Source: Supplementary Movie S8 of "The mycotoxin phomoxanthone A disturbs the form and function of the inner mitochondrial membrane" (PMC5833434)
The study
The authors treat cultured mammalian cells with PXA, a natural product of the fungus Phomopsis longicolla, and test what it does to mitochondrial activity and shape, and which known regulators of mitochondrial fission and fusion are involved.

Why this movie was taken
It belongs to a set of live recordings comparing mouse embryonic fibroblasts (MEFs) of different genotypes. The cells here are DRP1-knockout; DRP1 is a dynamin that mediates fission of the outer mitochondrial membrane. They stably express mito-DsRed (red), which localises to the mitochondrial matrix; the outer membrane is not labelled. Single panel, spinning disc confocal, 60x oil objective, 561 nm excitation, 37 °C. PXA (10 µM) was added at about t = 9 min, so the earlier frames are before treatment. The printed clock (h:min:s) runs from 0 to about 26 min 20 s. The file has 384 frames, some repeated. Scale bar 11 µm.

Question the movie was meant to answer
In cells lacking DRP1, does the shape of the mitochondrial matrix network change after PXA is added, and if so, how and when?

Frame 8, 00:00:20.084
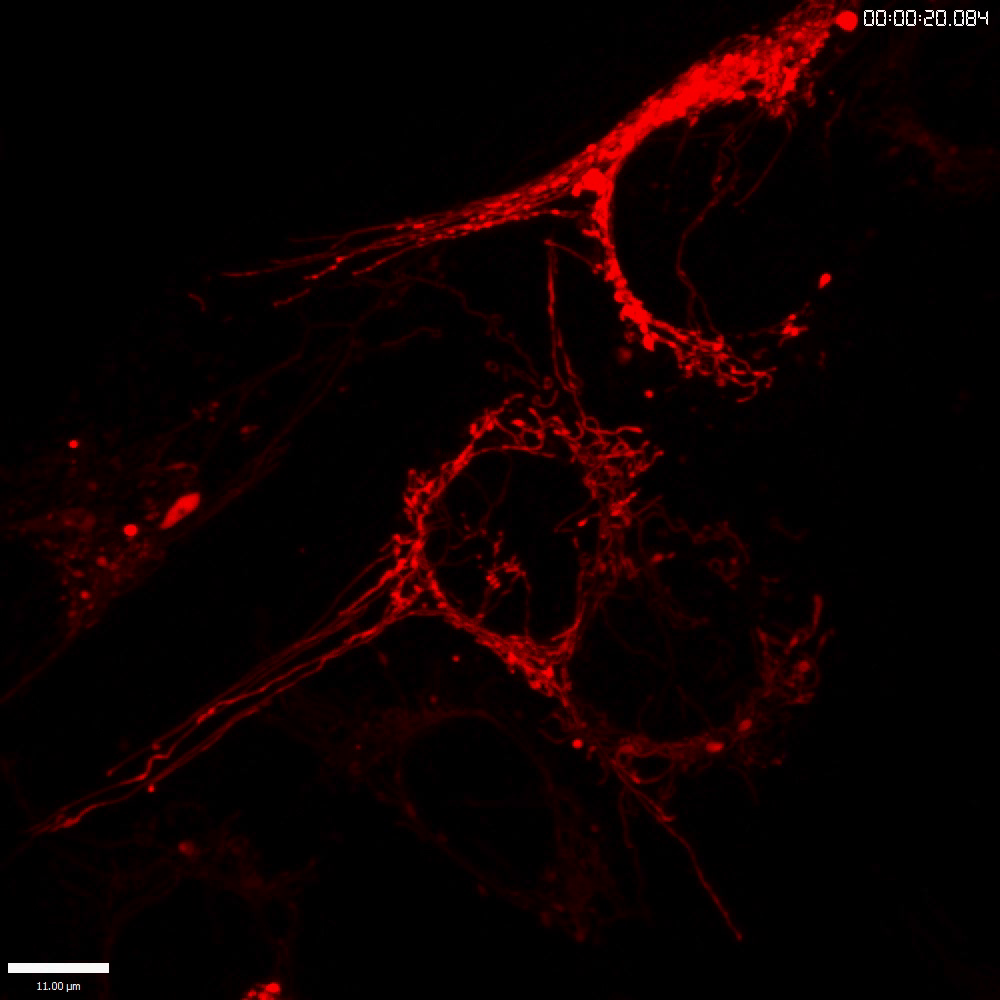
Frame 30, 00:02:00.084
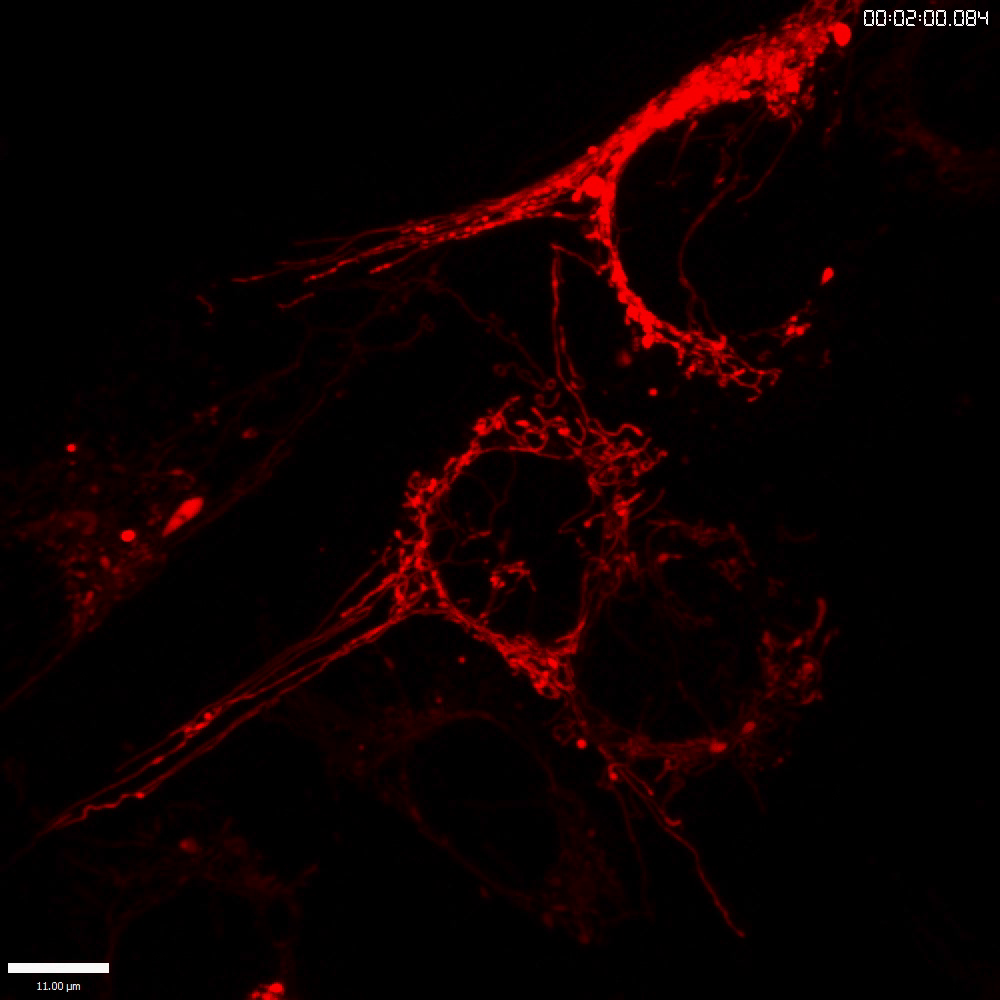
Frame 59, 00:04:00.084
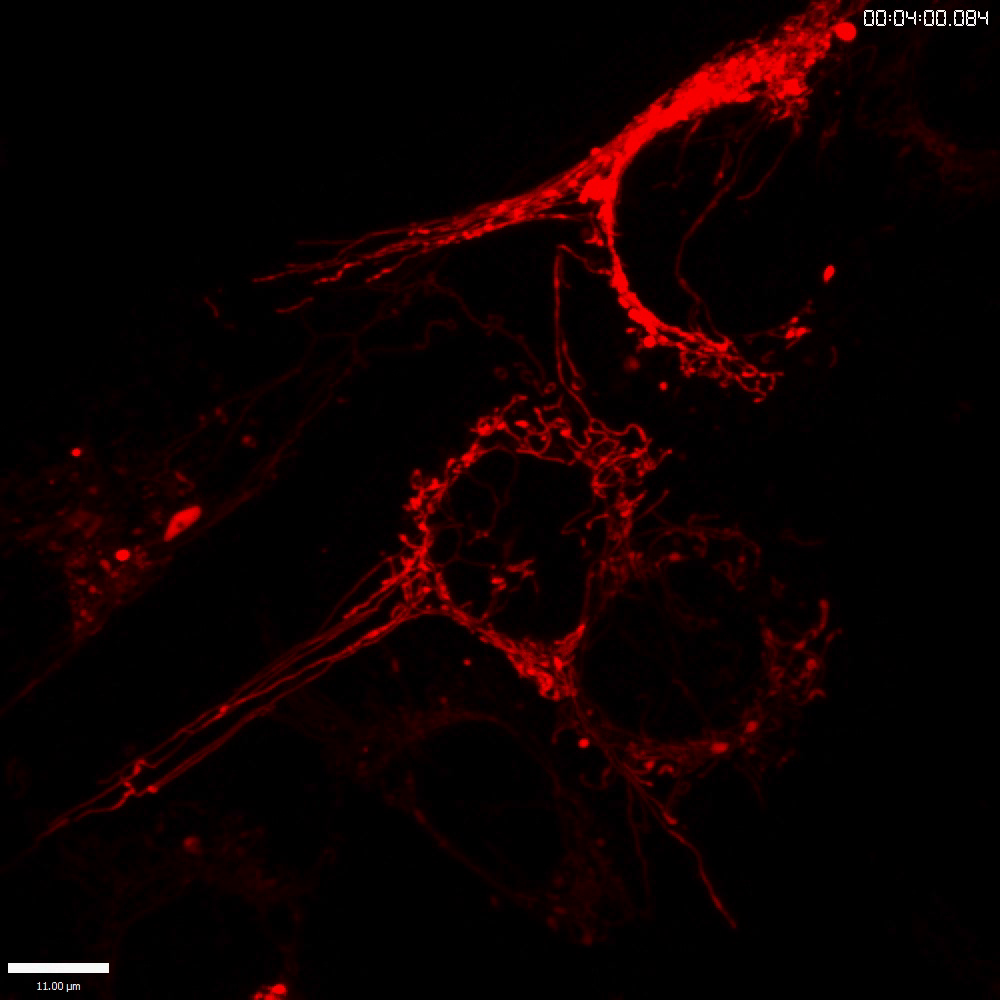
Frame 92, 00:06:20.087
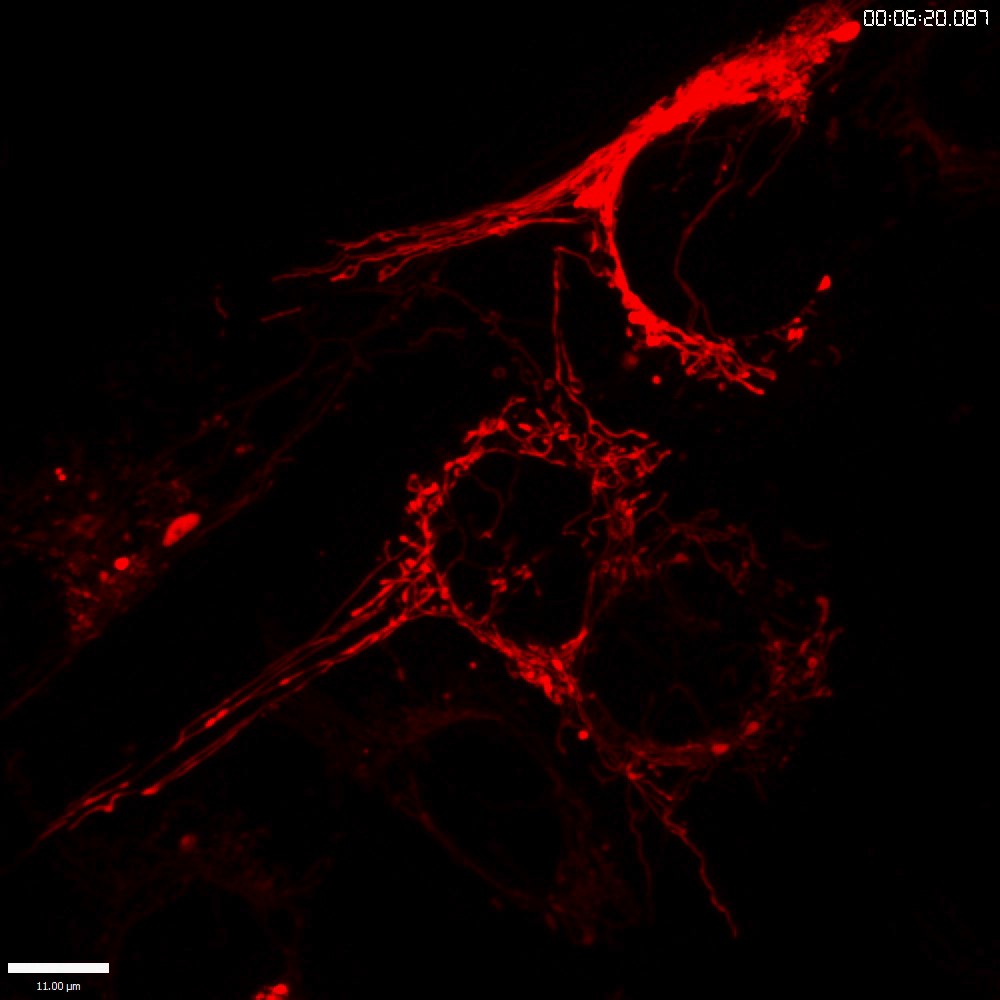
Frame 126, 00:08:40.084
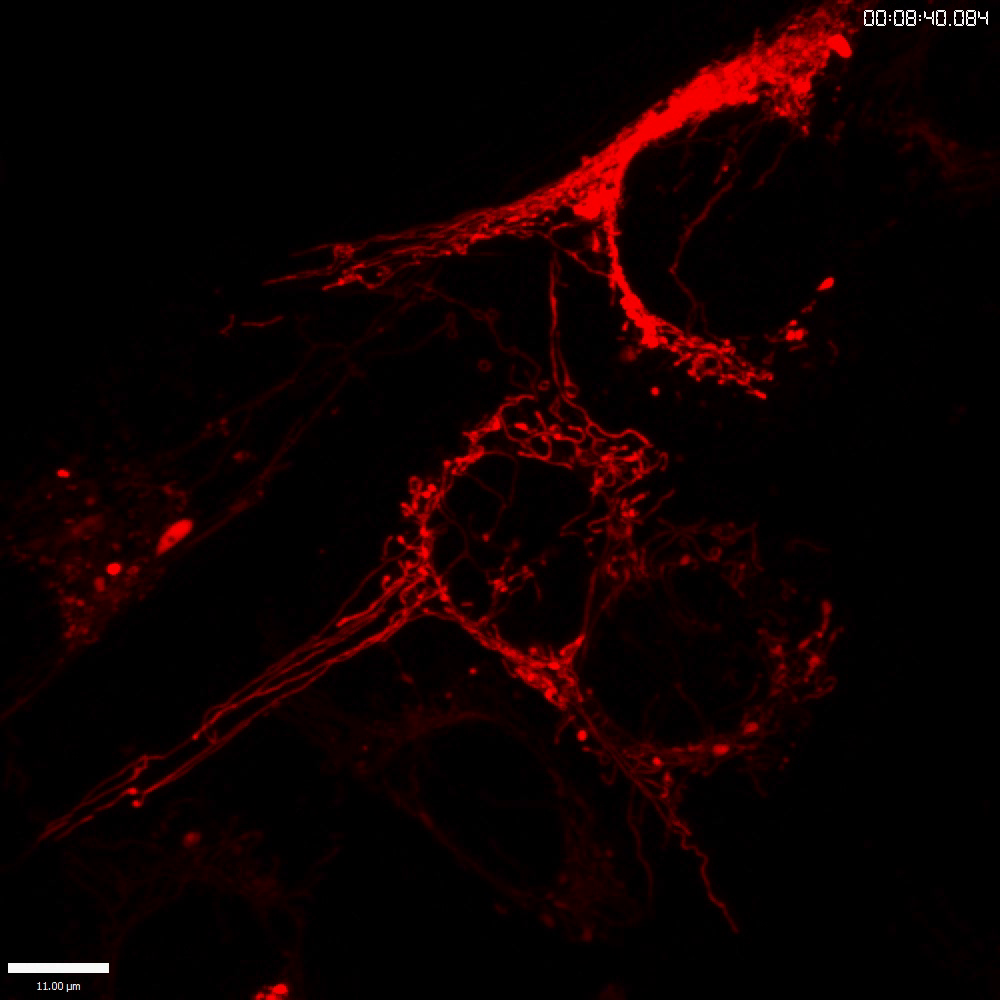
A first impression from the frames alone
Matrix beading that starts and fully reverses before PXA, in one cell at a time. DRP1-deficient cells constrict the matrix along many tubules at once (dimmer cell about 3:40; brightest cell about 5:20 and 6:40-7:00) and recover in 20-40 s while neighbours stay tubular. Beading across one cell, confined to that cell, points to a cell-wide signal. Reversible inner-compartment constriction is known in Drp1-knockout fibroblasts (PMC5472732). It is inference that PXA locks a pre-existing reversible state and does not create a new one. The trigger (calcium, light, ion flux) is not measured.

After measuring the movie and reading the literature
Untreated cells briefly bead their mitochondria and recover
In the one movie of DRP1-lacking cells, mitochondria in two of five outlined cells briefly pinched into beads before any drug was added and were tubes again at the next image 20 seconds later, while the neighbouring cells stayed smooth.

The limits come first. There is one DRP1-knockout movie, one time point every 20 s, no calcium, potential or outer-membrane label and no light series. The beading can be checked here; its cause cannot.

Cells without DRP1 cannot readily divide the outer mitochondrial membrane, yet their matrix can still pinch. Before the drug this is seen three times by eye, in 2 of 5 outlined cells. In the dimmer right-hand cell at 3:40 a process tubule turned into beads: intensity CV rose from 0.21 to 0.57 and was falling at the next time point, while total signal hardly changed. Loss of focus does not do that. At 5:20 many tubules of the brightest cell beaded together while neighbours did not; a blind tile map picks out this frame, 20 tiles against 0-7 in every other pre-drug frame. A third event at 7:00 is visible but no stronger than background by score. Recovery is quick but incomplete, since swollen and looped tips remain.

Three more bursts, missed by the first reader, came after nominal drug addition and before lasting beading: central cell at 10:00, left cell at 11:00, brightest cell at 12:20. Thus 4 of 6 events, in 3 of 5 cells, stand out.

Several measurements cut against a signal over the whole cell. In those four events only 13-27% of the cell's tiles clearly rose. The lower perinuclear box did not rise at 5:20, and an isolated matrix piece stayed smooth, though its owner is unclear. The 3:40 event is local by score. The central tubule was already uneven before 10:00. Tubule shortening also occurred without beading.

Wild-type cells given DMSO showed no burst, but about one was expected in so short a movie, so a genotype effect is not shown.

The best reading is known biology: reversible inner-compartment constriction, reported with the same kind of marker in Drp1-knockout fibroblasts. Light may promote it: Drp1-depleted fibroblasts pearl reversibly under red excitation, also on a spinning disc. Brief, asynchronous bursts argue against light alone as the timer. One hyperfused matrix per cell would also confine an event to that cell.

That PXA locks this state is untested. Lasting beading starts nearly together in several cells, the bursts do not, and six events cannot show a rate change.

The source paper does not report the bursts in what was looked at. What remains as new is small: several tubules of one cell beading in one frame, where the earlier study stressed unsynchronised mitochondria. Calcium imaging at 1 s steps with a light series would settle the cause.

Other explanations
(a) Focus shift, motion or compression: below 3%. Shared focal plane, one cell at a time, signal conserved in the traced tubule, repeats accounted for.
(b) Phototoxic pearling as the whole cause: about 30%. Needs a dose series; not available. For: red fluorophore and fission-deficient fibroblasts. Against: brief, asynchronous bursts.
(c) Spread through one connected, hyperfused matrix, without a cytosolic signal: about 30%. Also predicts cell confinement; fits the partial tile coverage and the smooth isolated piece. Needs faster imaging.
(d) Outer-membrane division and refusion within 20-40 s: below 5% in DRP1-KO (established role of DRP1); no outer label here.
(e) PXA locks this same state: about 25%. For: similar look, and 3 bursts before lasting break-up. Against: lasting beading starts nearly together in several cells 4-5 min after addition, bursts do not; WT cells fragment within about 1 min. 3 events in 9 min before and 3 in about 4.3 min after cannot show a rate change. Bead spacing was not compared.
(f) Medium or mechanical disturbance: unlikely for single-cell events.

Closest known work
Nearest: PMC5472732 (opened at passages): spontaneous, repetitive, reversible CoMIC with DsRed-mito, potentiated by Drp1 inhibition, present in Drp1-knockout MEFs, outer membrane mostly unchanged, matrix Ca2+ rises just before. Same: marker, genotype, beads, reversal. Differs: there each mitochondrion is 'unsynchronized' (described for neurons); here several tubules of one cell bead in one frame. That timing is all that is left as new.
PMC11853634 (opened at passages): reversible pearl-necklace mitochondria in fission-depleted human fibroblasts from red-dye phototoxicity, after about 20 s on a spinning disc. Same: cell type, fission deficit, red excitation, reversal. Differs: dyes, continuous exposure, recovery after light stops.
PMC13627768 (opened at passages): review citing rapid, reversible, Ca2+-linked pearling; the primary papers (Landoni, Sturm) were not opened and may already show many tubules beading together.
PMC9410301 (opened at passages): fungus lacking DnmA has spontaneous reversible constrictions.

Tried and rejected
Focus and repeated-frame artefacts rejected. The fixed-box Hessian index was weak: of nine boxes, only the dim perinuclear one passed z 4 before the drug. The blind tile map with local temporal medians caught 5:20, 10:00, 11:00 and 12:20 but not 3:40 or 7:00. Whole-outline scores missed 3:40 and 7:00, and gave z about 2 in frames without a claimed event (1:40 central, 2:20 brightest, 11:40 dimmer right, 13:00 left). Shortening as an event marker rejected: it also occurs without beading. Tracing after 9:00 switched strands and is not used. One script failed on syntax. Bead-spacing comparison and spread within a cell were not measured. S1-S4 not opened: other cells and markers.

